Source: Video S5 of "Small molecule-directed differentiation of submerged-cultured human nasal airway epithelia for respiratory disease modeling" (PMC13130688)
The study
The authors grow human nasal epithelial cells from brushings under medium on ordinary plastic, with a Notch-pathway inhibitor (DAPT) and a BMP inhibitor (DMH1), and test these cultures as models of airway disease, including primary ciliary dyskinesia (PCD), an inherited disorder of motile cilia.

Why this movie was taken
It is one of a set of high-speed movies of cultures from healthy donors and from PCD donors with different mutations. This one should be a submerged-differentiated culture from a PCD donor with HYDIN mutations. It is a single grey-scale panel that looks like bright-field, with no fluorescent marker visible. The methods give a 40× objective, a 37 °C chamber and at least 200 frames per second. The printed clock runs from 0 to 2.517 s; many of the 512 frames may be duplicates. Scale bar 50 µm.

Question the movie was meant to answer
Is there ciliary movement in this culture, and if so, where in the field and how fast?

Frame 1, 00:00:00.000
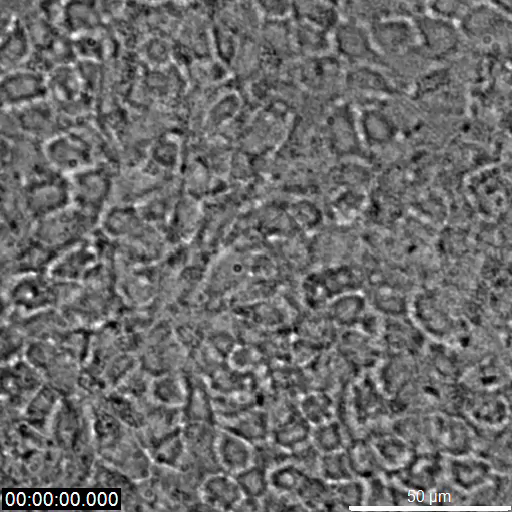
This is a sheet of human nasal epithelium seen from above: tightly joined cells, many outlined by refractile borders about 10 to 15 µm apart, with flatter, poorly outlined regions between them. The contrast is optical, so cell types cannot be assigned with certainty. Blocking Notch with DAPT is meant to push basal progenitors toward the multiciliated fate, and DMH1 to support differentiation by restraining BMP signalling. A mature multiciliated cell carries some hundreds of apical cilia; in each, dynein motors slide the outer microtubule doublets, and the central pair with the radial spokes regulates that sliding to shape the bend. Healthy airway cilia beat at roughly 10 to 15 Hz at 37 °C and propel mucus.

HYDIN belongs to a central-pair projection. In other HYDIN patients the dynein arms remain, and cilia typically beat stiffly, with reduced amplitude and poor coordination, while some stand still. The movie therefore asks whether any cells here beat, where and how fast.

At time zero the sheet looks largely continuous. Fine granular texture over several cells, including some in the enlarged region, could be ciliary tufts seen end-on, but apical microvilli, vesicles or mucus would look similar. A single instant cannot show beating, so motility is still undetermined.

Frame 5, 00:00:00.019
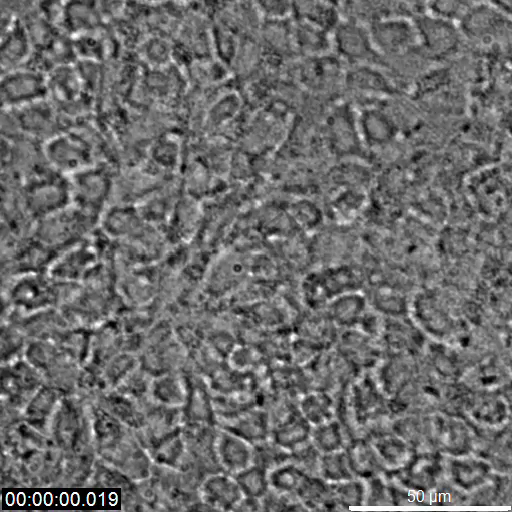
Multiciliated cells scattered across the whole sheet are probably already moving their cilia, while the epithelium around them stays still. Over these 19 ms the cell borders and bright junctions hold their places, but fine texture shifts within several dozen small patches, most about the width of one apical surface (up to roughly 10 µm). They include one beside the large smooth cell near the centre, several around the dark, branched cell border, and others toward every edge of the field. Because the change is confined to these patches, stage drift or tissue movement cannot explain it, and clustered cilia bending over a fixed apical surface would. Drifting mucus or vesicles in some patches cannot be excluded yet.

At a healthy 10 to 15 Hz, this interval would cover only about a fifth to a quarter of a beat. Neither a full cycle nor a frequency can be read, so whether the movement is rhythmic, and how wide its stroke is, stays open. By area, most of the sheet shows no clear motion.

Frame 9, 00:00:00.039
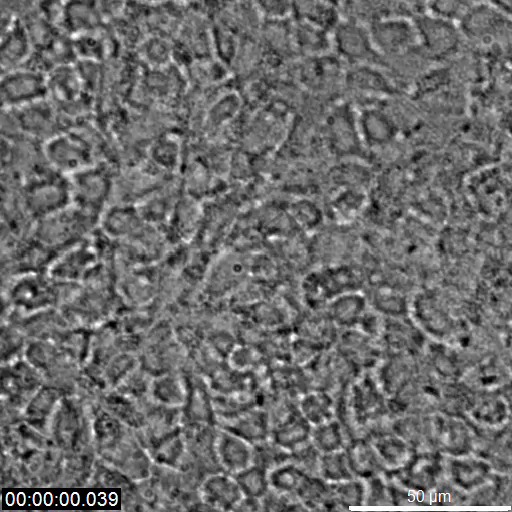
Ciliary bending now looks more likely in dozens of cells dispersed through the sheet, while most of the epithelial area between them stays still. Below the dark, branched cell border, one elongated cell carries a dark band beside a bright spot throughout these 20 ms; the band shifts and lengthens step by step at its ends, and the finer grain over the rest of that apical surface rearranges. The small patch just under the branched border and the one at its foot also rearrange, while the borders around all three hold their positions. A progressive change over a fixed cell outline fits a group of cilia sweeping together better than random image noise, and tissue drift would have moved the borders too.

Dynein-driven sliding is probably still at work in these cells, as expected if HYDIN loss affects the central pair but spares the dynein arms. The 39 ms so far would be only about half a healthy beat, and no full return has appeared, so rhythm, frequency and stroke width remain unknown. The still cells may lack cilia or carry immotile ones.

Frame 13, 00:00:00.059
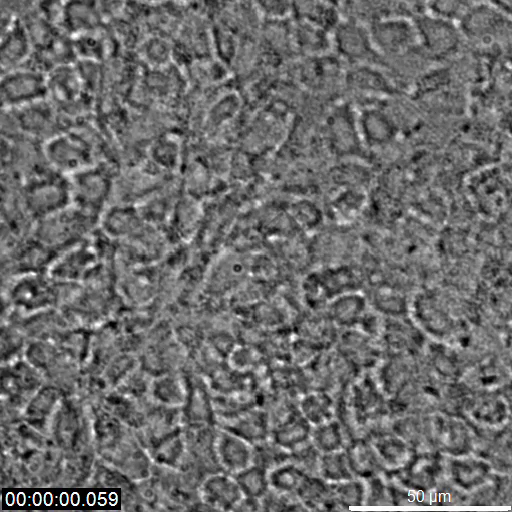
Cilia in the scattered active cells probably keep bending, and some may have begun to reverse their stroke. Below the dark, branched border, the dark band on the elongated cell persists but draws back at one end and thickens at the other over these 20 ms, while the grain beneath it shifts. The striped patch just under that border loses its contrast and becomes mottled, and granular texture also rearranges over neighbouring cells further down and in patches elsewhere in the sheet. The borders and the branched junction stay fixed, so the movement is confined to the apical surfaces of these cells.

Fading stripes and a shifting band fit cilia swinging back or falling out of step, and either could follow from a central pair weakened by HYDIN loss. Tilting of cilia through focus would look similar. Because the earlier texture has not clearly returned, a full cycle is still unproven: 59 ms would cover roughly 60 to 90% of a healthy beat. By area, most of the sheet shows no clear motion.

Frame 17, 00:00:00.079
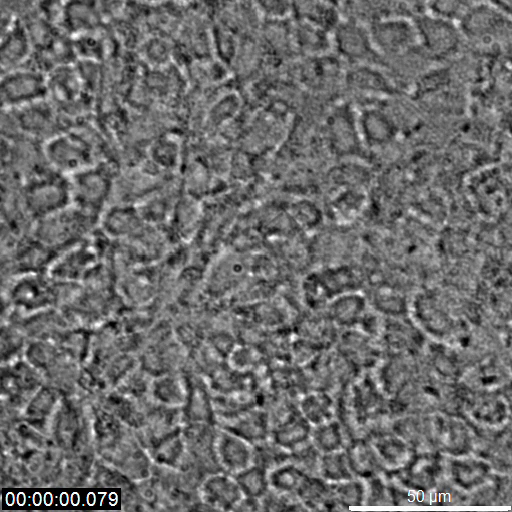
Two neighbouring groups of cilia have now completed what looks like their first full beat. At the foot of the dark, branched border, weak mottling sharpens over these 20 ms into a tight cluster of dark and light grains that resembles the pattern seen at the start. The patch just under the border also regains its starting texture by 0.079 s. Their returns after about 74 and 79 ms would correspond to roughly 13 Hz, although one cycle is a weak basis. Beside the large smooth central cell another patch resolves into a dark arc, while the elongated cell rearranges only modestly and has not yet repeated, so its cilia are probably slower. The borders stay fixed, and a pattern that comes back in place favours cilia over drifting mucus or vesicles.

Neighbouring patches change at different moments, which suggests that their cilia are not beating in step. Poor coordination would fit a central pair lacking HYDIN, but immature tissue polarity in culture could do the same. Active patches remain dispersed across the field, with still epithelium between them.

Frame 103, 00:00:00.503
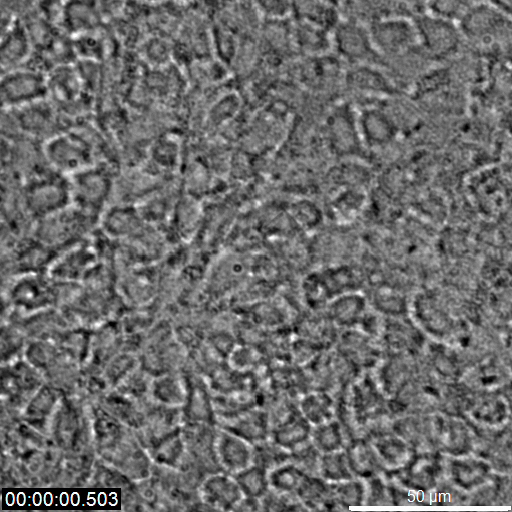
Cilia are now beating rhythmically, since the same textures return over the same fixed apical surfaces. In the small patch just under the dark, branched border, fine parallel stripes are sharp near 0.43 s, dissolve into mottling by about 0.46 to 0.47 s, and re-form by 0.49 s; the texture at 0.503 s best matches that at 0.424 s. Stripes appear at more than one point of the stroke, so the whole pattern, with a cycle of about 79 ms or 12 to 13 Hz, is the better guide to the beat. The grains at the foot of the border repeat after nearly the same time and are strongest about 25 ms before the stripes. The elongated cell takes longer, about 95 ms or 10 to 11 Hz, with its dark band changing shape but never disappearing. Repetition in place makes drifting mucus or noise unlikely.

Dynein sliding and its switching probably still work here, so any HYDIN defect may lie in stroke shape, which this view cannot resolve. Over these 0.42 s dozens of active patches across the sheet stay put, and the epithelium between them remains still.

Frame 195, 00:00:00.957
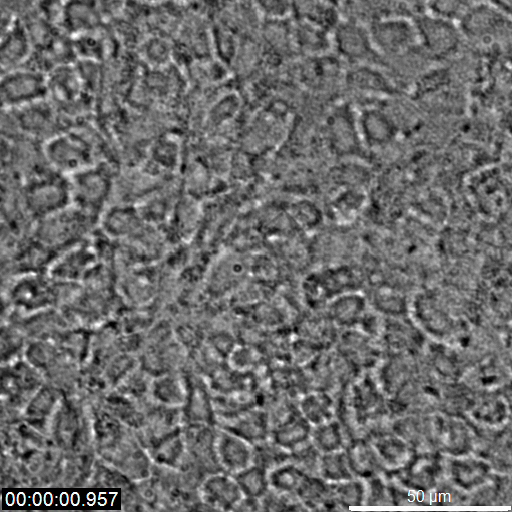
The same dispersed cells keep beating, and each holds its own steady rhythm while the epithelium between them stays still. Just under the dark, branched border, fine stripes are sharp from about 0.89 to 0.91 s, fade by 0.93 s, and give way to dark mottling at 0.957 s that closely resembles the pattern at 0.878 s. That cycle of roughly 80 ms again gives 12 to 13 Hz.

The patch beside the large smooth central cell darkens, weakens and darkens again over about the same time. The grains at the foot of the branched border are now strongest and weakest some 15 to 25 ms after the stripes, whereas around 0.47 s they led. The two neighbours therefore run at slightly different rates and slide past each other, as independent oscillators would. Dynein-driven bending is probably well sustained. A frequency in the usual airway range does not rule out HYDIN disease, in which stiff, shallow strokes can keep their pace. No clear spread of beating appears in 0.45 s.

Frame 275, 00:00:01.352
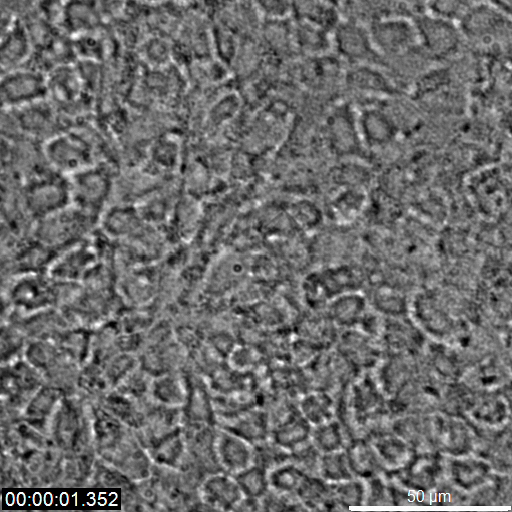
The same scattered cells are still beating, and no additional cells have clearly joined in. Under the dark, branched border, striped dark mottling is strong at 1.273 s, nearly gone by about 1.32 to 1.33 s, and back by 1.352 s, again a cycle of roughly 80 ms or 12 to 13 Hz. The grains at the foot of that border and the dark patch beside the large smooth cell also return close to their starting patterns. The elongated cell does not, which fits its slower beat. Grains and stripes are now strong at nearly the same moment, the grains recovering slightly ahead; around 0.9 s the grains had trailed. Neighbouring cells thus have similar but not equal rates, and no fixed phase between them.

The rhythm suggests that dynein switching works; any HYDIN defect would have to show in stroke shape, still unresolved here. No granules visibly travel across the sheet, so transport is not evident, though dispersed cells beating out of step could explain that without a stroke defect.

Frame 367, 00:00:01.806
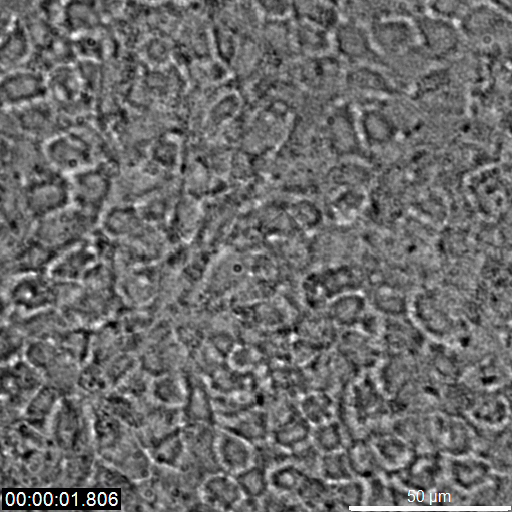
The same dispersed cells keep beating their cilia at about the same pace, so their dynein motors and ATP supply are probably sustaining the rhythm. Under the dark, branched border, dark mottling at 1.727 s gives way to sharp stripes around 1.757 to 1.767 s, which fade by 1.786 s before similar mottling returns at 1.806 s. That is again about 80 ms, or 12 to 13 Hz.

The grains at the foot of that border and the dark patch beside the large smooth cell also complete roughly one cycle, both weakest near 1.77 s and dark again by 1.806 s. The grains reach their weakest point about 15 ms before the stripes, much as around 1.3 s but unlike 0.9 s, when they trailed. Differently oriented cilia could pass through focus at different moments, but a fixed viewing angle would give a fixed offset. The changing offset therefore points to cells that really run at slightly different rates.

No new beating site or transport is evident, and the epithelium between the active patches remains still, whether unciliated or immotile. HYDIN's effect on stroke shape remains unresolved.

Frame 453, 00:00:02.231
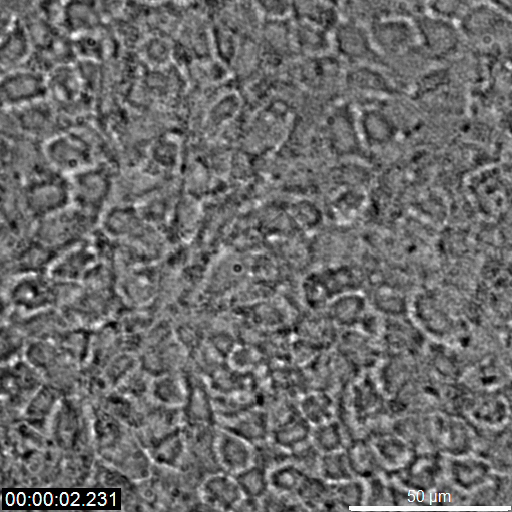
The same dispersed cells are still beating their cilia, with no clear slowing or spread after another 0.42 s. Under the dark, branched border, stripes that are sharp at 2.152 s fade through 2.172 to 2.191 s, then return by 2.211 s and closely match their starting pattern by 2.231 s. One beat there again takes about 80 ms, or 12 to 13 Hz.

The grains at the foot of that border, some 15 to 20 µm away, are darkest at about 2.181 to 2.201 s, while the stripes are weak, so they now lead by roughly 25 ms, about a third of a beat. Around 1.74 s both were strongest together, so the offset has widened as the faster grains, at about 13.3 Hz, gain on the stripes. Flow through the shared medium might still nudge them, but it does not lock the two patches to a common beat.

The sustained rhythm suggests that dynein switching is steady. The epithelium between active cells remains still and nothing visibly travels across the sheet, so these uncoordinated patches give no sign of useful transport. Whether HYDIN loss narrows their stroke cannot be judged from above.

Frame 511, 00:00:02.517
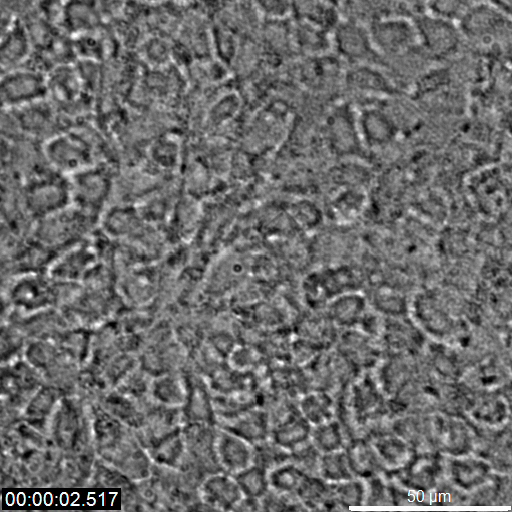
The same dispersed cells are still beating at the end of the recording, with no visible slowing, so their dynein motors have probably stayed powered throughout. Under the dark, branched border, dark mottling at 2.438 s turns into stripes by 2.448 s, which fade after about 2.47 s and are almost lost near 2.497 s. Similar mottling returns by 2.517 s, so one beat there again takes about 80 ms, or roughly 12 to 13 Hz.

The dark arc beside the large smooth cell fades around 2.46 to 2.48 s and then recovers as the stripes weaken. The grains at the foot of the border are also dark near 2.497 s, so their lead of about a third of a beat has changed little since 2.2 s.

The culture therefore has ciliary movement in dozens of cells scattered over the field, at differing rates with a typical value near 11 Hz. The epithelium between them looks still and no transport is visible. If this is the HYDIN donor, this fits a defect that leaves dynein-driven beating intact, but sparse differentiation could also explain the still areas, and stroke shape needs a side view.

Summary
Dozens of multiciliated cells scattered through this nasal epithelial sheet beat their cilia from the first frames to the last, while the epithelium between them stays still. Beating covers about 15% of the field, in some 55 to 60 patches mostly about 10 µm across, close to one cell each. Dynein motors probably slide the axonemal doublets, and regular switching of that sliding bends each cilium back and forth. Each patch keeps its own pace, mostly 8 to 13 Hz, typically 11 Hz, without slowing over 2.5 s. Just under the dark, branched border cilia beat at 12.7 Hz, at its foot at 13.3 Hz, and on the elongated cell below at about 10.6 Hz. Neighbouring borders stay fixed, so apical structures move over anchored cells. If this is the HYDIN donor, the motors keep time despite a presumed central-pair defect. No transport across the sheet was visible.

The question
Yes, there is ciliary movement, and it is widespread: active cells lie in every part of the field, with still areas between them that may be unciliated, immotile or out of focus. Most beat at 8 to 13 Hz. That includes the mean of 10.1 Hz reported for healthy children's nasal cilia at 37 °C (PMC7545929). However, in what is probably this study's healthy submerged culture, beating covers about 42% of the field at typically 18 to 19 Hz, so the cells here appear slower and sparser. One field per culture cannot separate genotype from donor, differentiation or region. Two other movies of the set, probably from other PCD donors, show no beating by the same measure. HYDIN patients elsewhere ranged from 10.8 Hz to none (PMC11601013), with stiff, poorly coordinated strokes (PMC11369241). These frames carry no genotype label and show no stroke profile, so they cannot establish a HYDIN defect.

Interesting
1. Dark and light bands at the foot of the border rise and fall together by only about 1 to 2 µm. Cilia there may beat in unison with a short stroke, but projection from above could shorten it. Fairly sure of the shared movement, unsure of the true amplitude. Test: side-view imaging against healthy cultures.

2. From about 1.8 s the bands there carry extra fine streaks, yet each beat resembles the last as closely as before. A slight change in which cilia pass through focus fits better than a growing loss of coordination. Low confidence. Test: longer recordings with focus control and single-cilium tracking.

3. The striped and grain patches, 15 to 20 µm apart, slip past each other by about one to one and a half beats over the movie. They are close to in step near 1.74 s, but a third of a beat apart by 2.2 s. Their cells therefore act as separate oscillators, not locked by flow. Fairly sure of the slip; whether it reflects HYDIN loss or immature tissue polarity is open. Test: phase maps over minutes in healthy and HYDIN cultures, then raise medium viscosity to strengthen coupling.

